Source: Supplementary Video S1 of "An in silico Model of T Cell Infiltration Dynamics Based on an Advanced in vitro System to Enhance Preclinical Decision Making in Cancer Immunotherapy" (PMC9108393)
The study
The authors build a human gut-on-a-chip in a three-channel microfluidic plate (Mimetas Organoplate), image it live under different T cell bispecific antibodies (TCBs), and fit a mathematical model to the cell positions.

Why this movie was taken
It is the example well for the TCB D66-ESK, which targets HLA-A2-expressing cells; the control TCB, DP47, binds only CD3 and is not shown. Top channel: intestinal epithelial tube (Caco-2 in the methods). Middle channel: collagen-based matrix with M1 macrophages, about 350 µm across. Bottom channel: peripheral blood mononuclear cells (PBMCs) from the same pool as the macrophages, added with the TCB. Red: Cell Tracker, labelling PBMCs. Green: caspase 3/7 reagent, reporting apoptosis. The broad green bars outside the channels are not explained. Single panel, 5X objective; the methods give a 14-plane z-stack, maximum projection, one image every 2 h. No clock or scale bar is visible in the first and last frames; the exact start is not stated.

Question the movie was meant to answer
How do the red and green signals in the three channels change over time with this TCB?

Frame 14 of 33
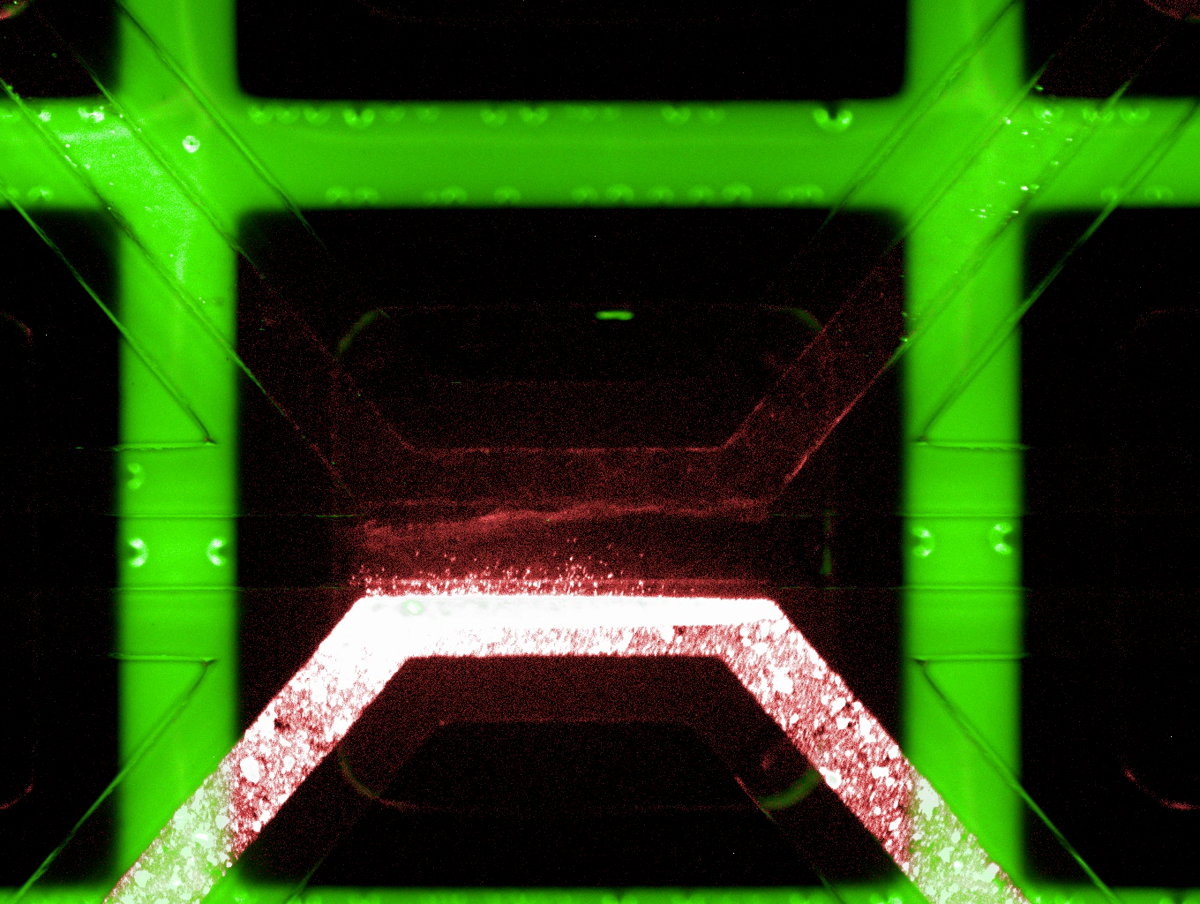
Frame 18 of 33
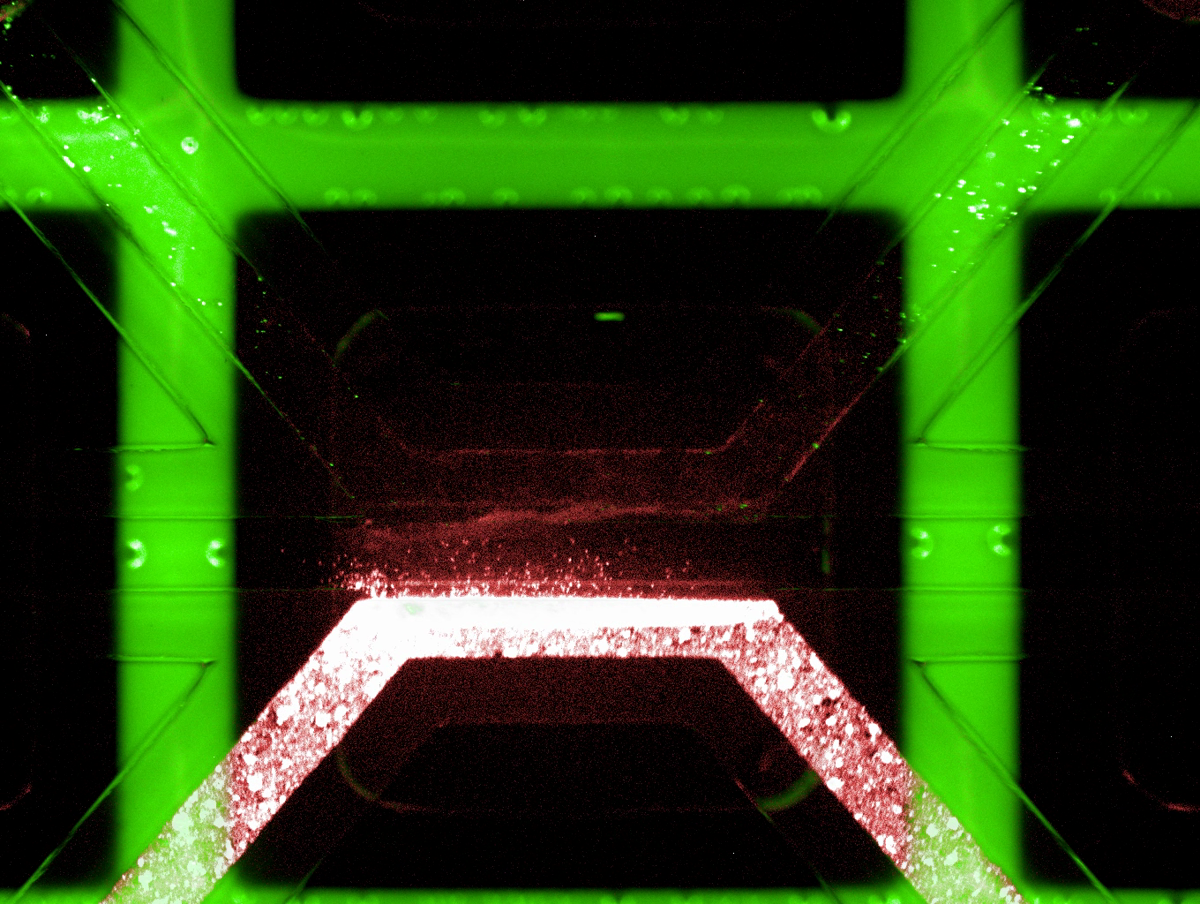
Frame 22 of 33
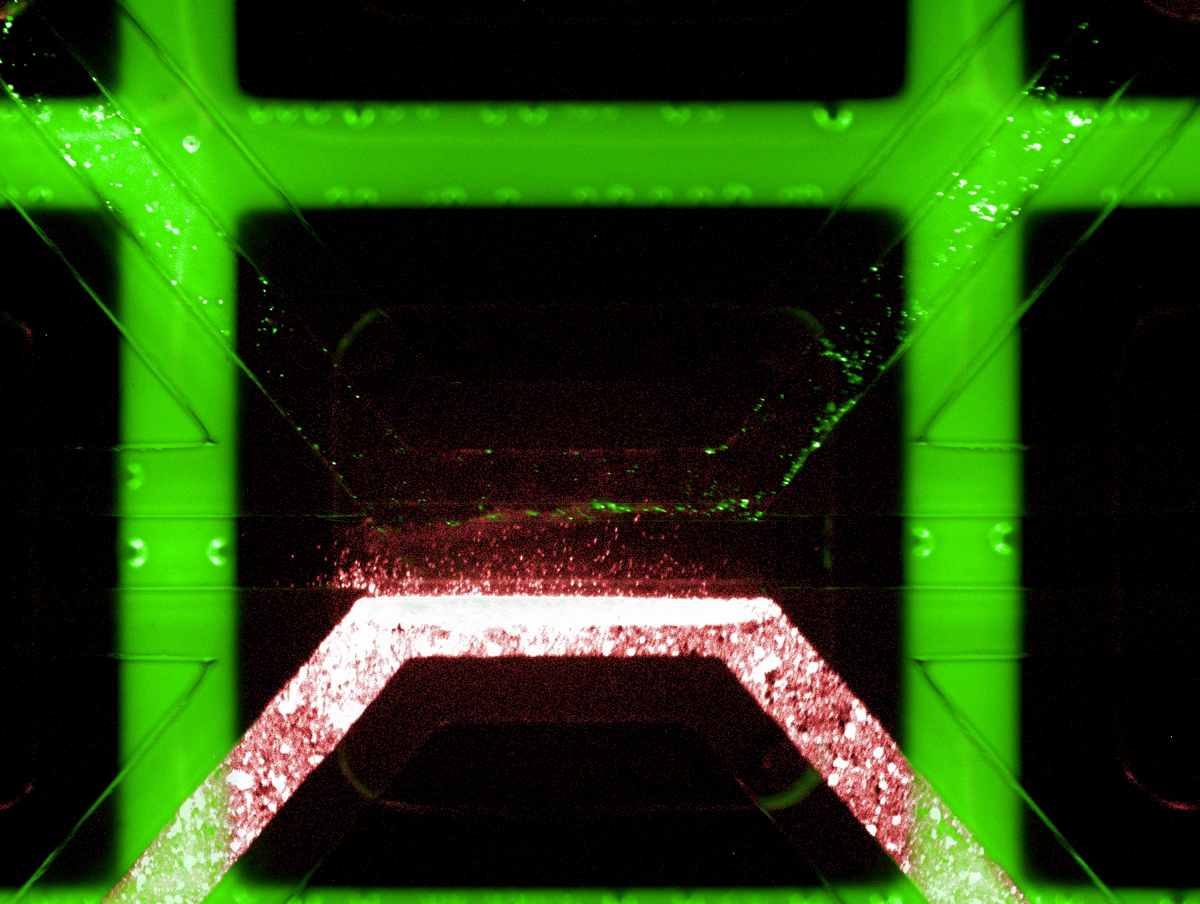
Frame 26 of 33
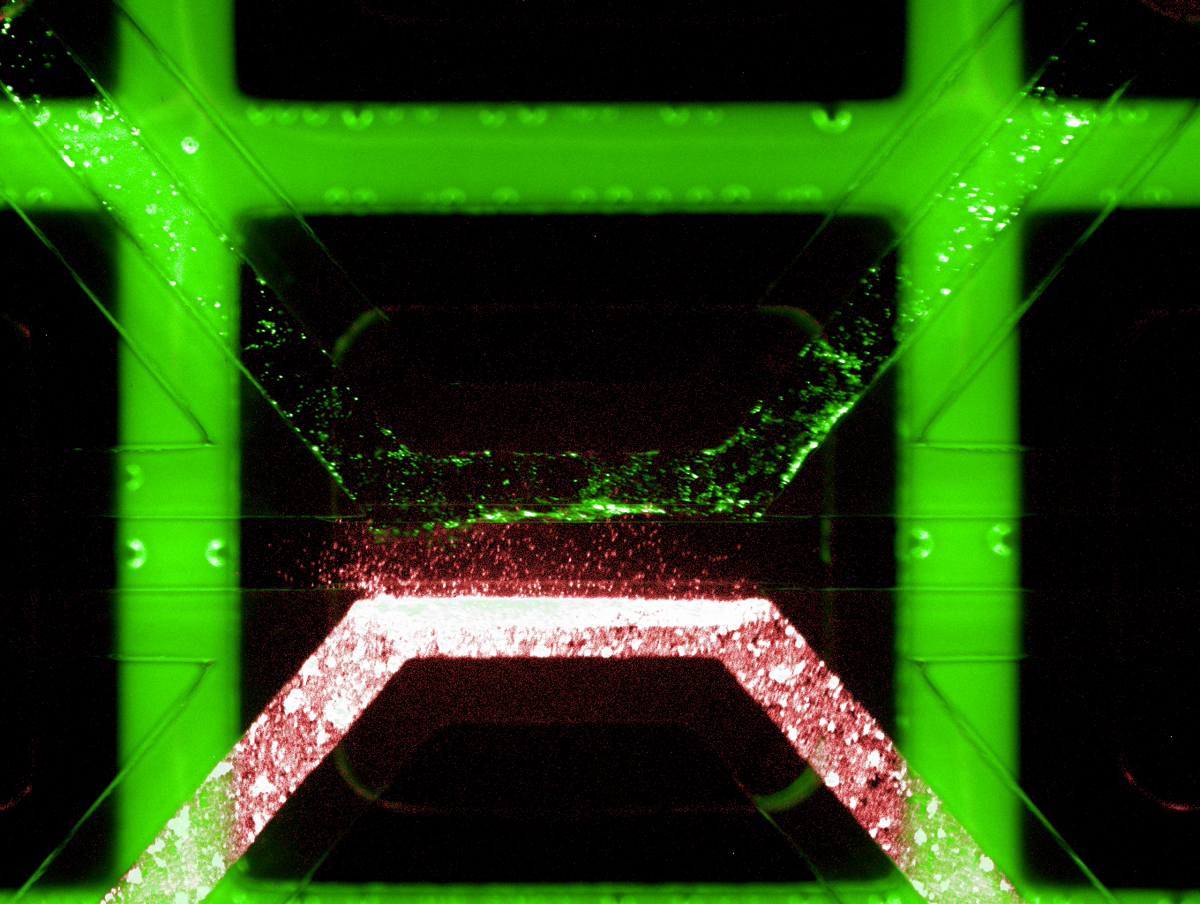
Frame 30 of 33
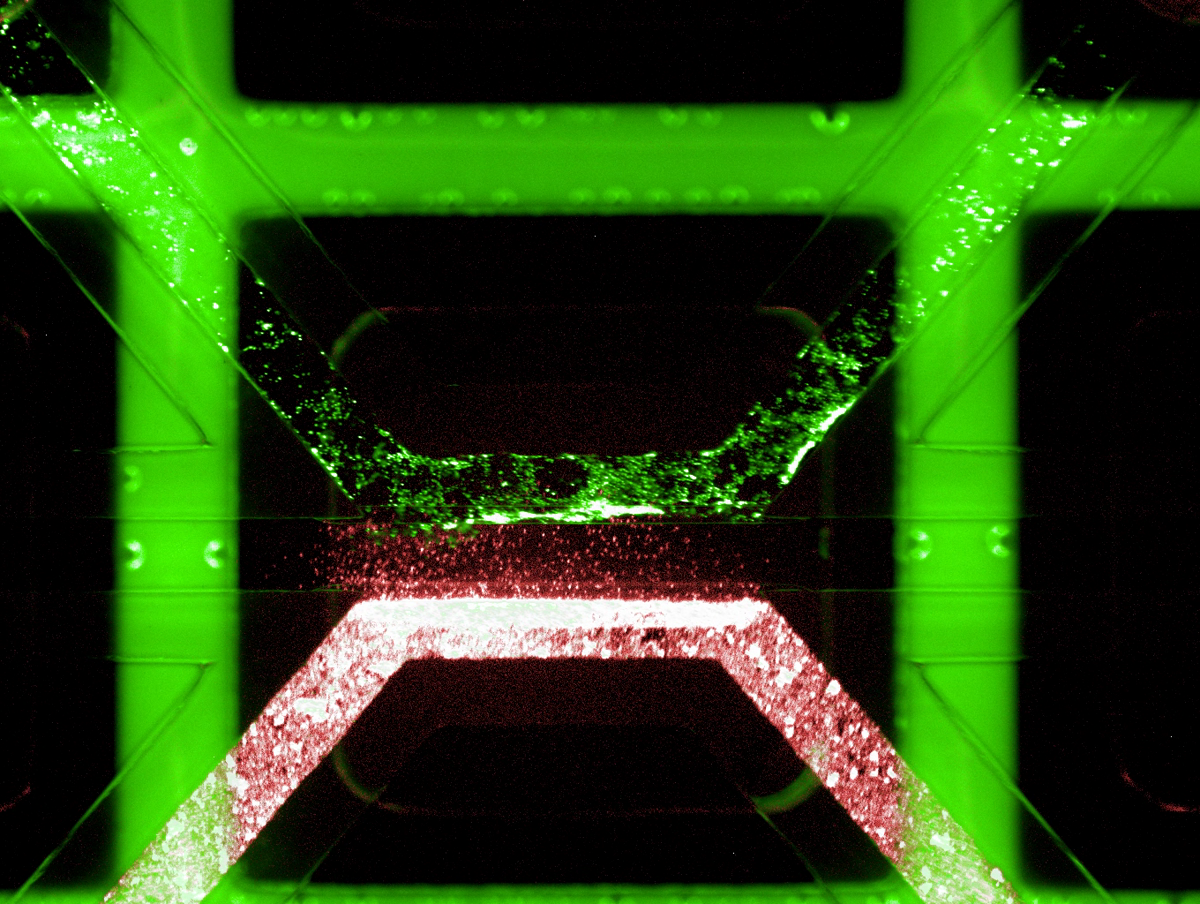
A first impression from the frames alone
Death along the gel-facing wall runs opposite to the gradient of immune invasion. Seen: PBMCs enter the collagen most densely at the left and middle and least at the right, yet caspase 3/7-positive cells appear first at the right corner and progress leftward. Inference: local density of labelled T cells does not predict onset of killing here, which challenges a simple contact-killing model fitted to cell positions. Death may propagate from the right arm through neighbours, or a soluble signal may act with local differences in epithelial sensitivity.

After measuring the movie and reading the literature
Gut-wall death starts where fewest immune cells show
In this one gut-on-a-chip well, the gel-facing wall starts dying at the corner with the fewest visible immune cells, but a few cells in both side arms, which do not border the gel, were dying as early, and the cause is untested.

What could not be tested comes first: there is one well and no other movie, no T-cell stain, no no-PBMC control and no cytokine reading. The cause is therefore open.

What is seen is that the right corner of the gel-facing wall dies early. By frame 20, 9 of 15 corner sites are caspase-positive against 15 of 95 along the rest of the wall. The gel below holds few visible PBMCs: 4 detected in the right third at frame 18 against 27 and 32 to the left and middle, none near the wall. Typical cells planted into the image are found equally well there, dim ones mostly are not.

The leftward progress is mixed. Segment averages run right to left, and still do when the corner is left out (rho -0.95 at a fixed level, -0.85 at a quarter of final level, -0.53 at half). Single sites outside the corner do not (95 sites, rho -0.15, p=0.16), and by frame 19 every segment has at least one dying cell. New sites are not closer to old ones than shuffled onsets. I read this as scattered starts with a rightward bias, not a demonstrated wave. The inverse link to PBMC density is not significant (p 0.11 to 0.22, 8 segments).

The first reader missed the arms, which do not border the gel (Figure 1). At frames 15-17 the upper left arm has 4-6 puncta and the upper right arm 0-6, while the wall outside the corner has none. But this is a minority: 12 of 69 upper-arm sites by frame 18. Typical onset in the upper left arm equals the wall's, and the lower arms are no earlier. So the arms show that some early death does not need gel cells alongside; they do not show that the arms lead.

The paper does not map death along the tube. Its model is one-dimensional and leaves out epithelial death, so there is no contact-killing model to challenge. Figure 3's cytotoxic row appears to be this same well with the corner and arms cropped off. Its non-targeting DP47 well shows wall caspase from the 12 h panel, so some wall death is background.

Local tube condition plus TCB-driven killing is my best guess, at 45%. Soluble bystander killing, known from bispecifics in gel (PMC11967296), and unseen effector cells remain open. Onset maps with arms over the 16 wells, including DP47, would decide: an early right corner in DP47 wells would point to tube condition.

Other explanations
1. Soluble signal (IFN-gamma, TNF, TCB itself) with local differences in epithelial sensitivity, close to the first reader's second idea: about 20%. For: bystander killing by a bispecific up to 250 µm away (PMC11967296); would allow onset away from dense cells. Against: needs unequal sensitivity to explain the right side; nothing soluble was measured.
2. Unseen effector cells (dim, dye-diluted or in other planes) reach the right side or the arms first: about 20%. For: half-bright cells recovered only 20-33%. Against: typical cells recovered 95% at the right wall and none detected near it at frame 18.
3. Death passing from neighbour to neighbour from the right arm: about 7%. For: right-to-left order of segment means. Against: corner median 20 comes before the adjoining lower right arm, 24 (p=0.004); new puncta not near old ones (111 sites, 2-h frames, limited power).
4. Display or focus artefact: about 5%. Against: order holds after scaling to own final level at 25% and areas beside the tube stay at 0. For: wall noise and brightness differ by region and the 50% order is weak.
Remaining 3%: none of these.

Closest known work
Nearest: PMC11967296 (opened at matching passages). CD3xHER2 bispecific and T cells in ECM; distant HER2-negative tumoroids die through IFN-gamma and TNF-alpha, up to 250 µm. Same: bispecific-driven death away from direct targeting in a gel. Differs: antigen-negative tumoroids, cytokines tested. 
PMC11087266 (opened at passages): TCBs on intestinal organoids with PBMCs, caspase-3/7 and T-cell zone counts; damage goes with T-cell proliferation, migration and entry, i.e. the opposite tendency. Fixed sections for the spatial part. 
PMC8373379 (opened at passages): TCBs on organ chips; caspase-3/7 and attached PBMCs reported per chip in the passages read. 
PMC6888156 and PMC9046410: search hits only, not opened. 
Left as new: in one well, where along an OrganoPlate gut tube caspase starts. No paper found on that.

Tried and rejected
Steady leftward front: segment means say yes, even without the corner; single sites say no, so neither claimed nor ruled out. My own first claim that death begins in the arms: narrowed to a few early sites after counting. Neighbour spread: no clustering. Red detection bias: rejected for typical cells, open for dim ones. Counts under the plate bars: 50+ false maxima before frame 14, not used. Red-only puncta in the lumen after frame 25: may be edges of green spots, not used. Puncta above the tube (up to 5 from frame 17) are off-tube, so small counts at frame 17 and later carry some background; the areas beside the tube stay at 0. Figure 3 as a repeat: same well by eye.

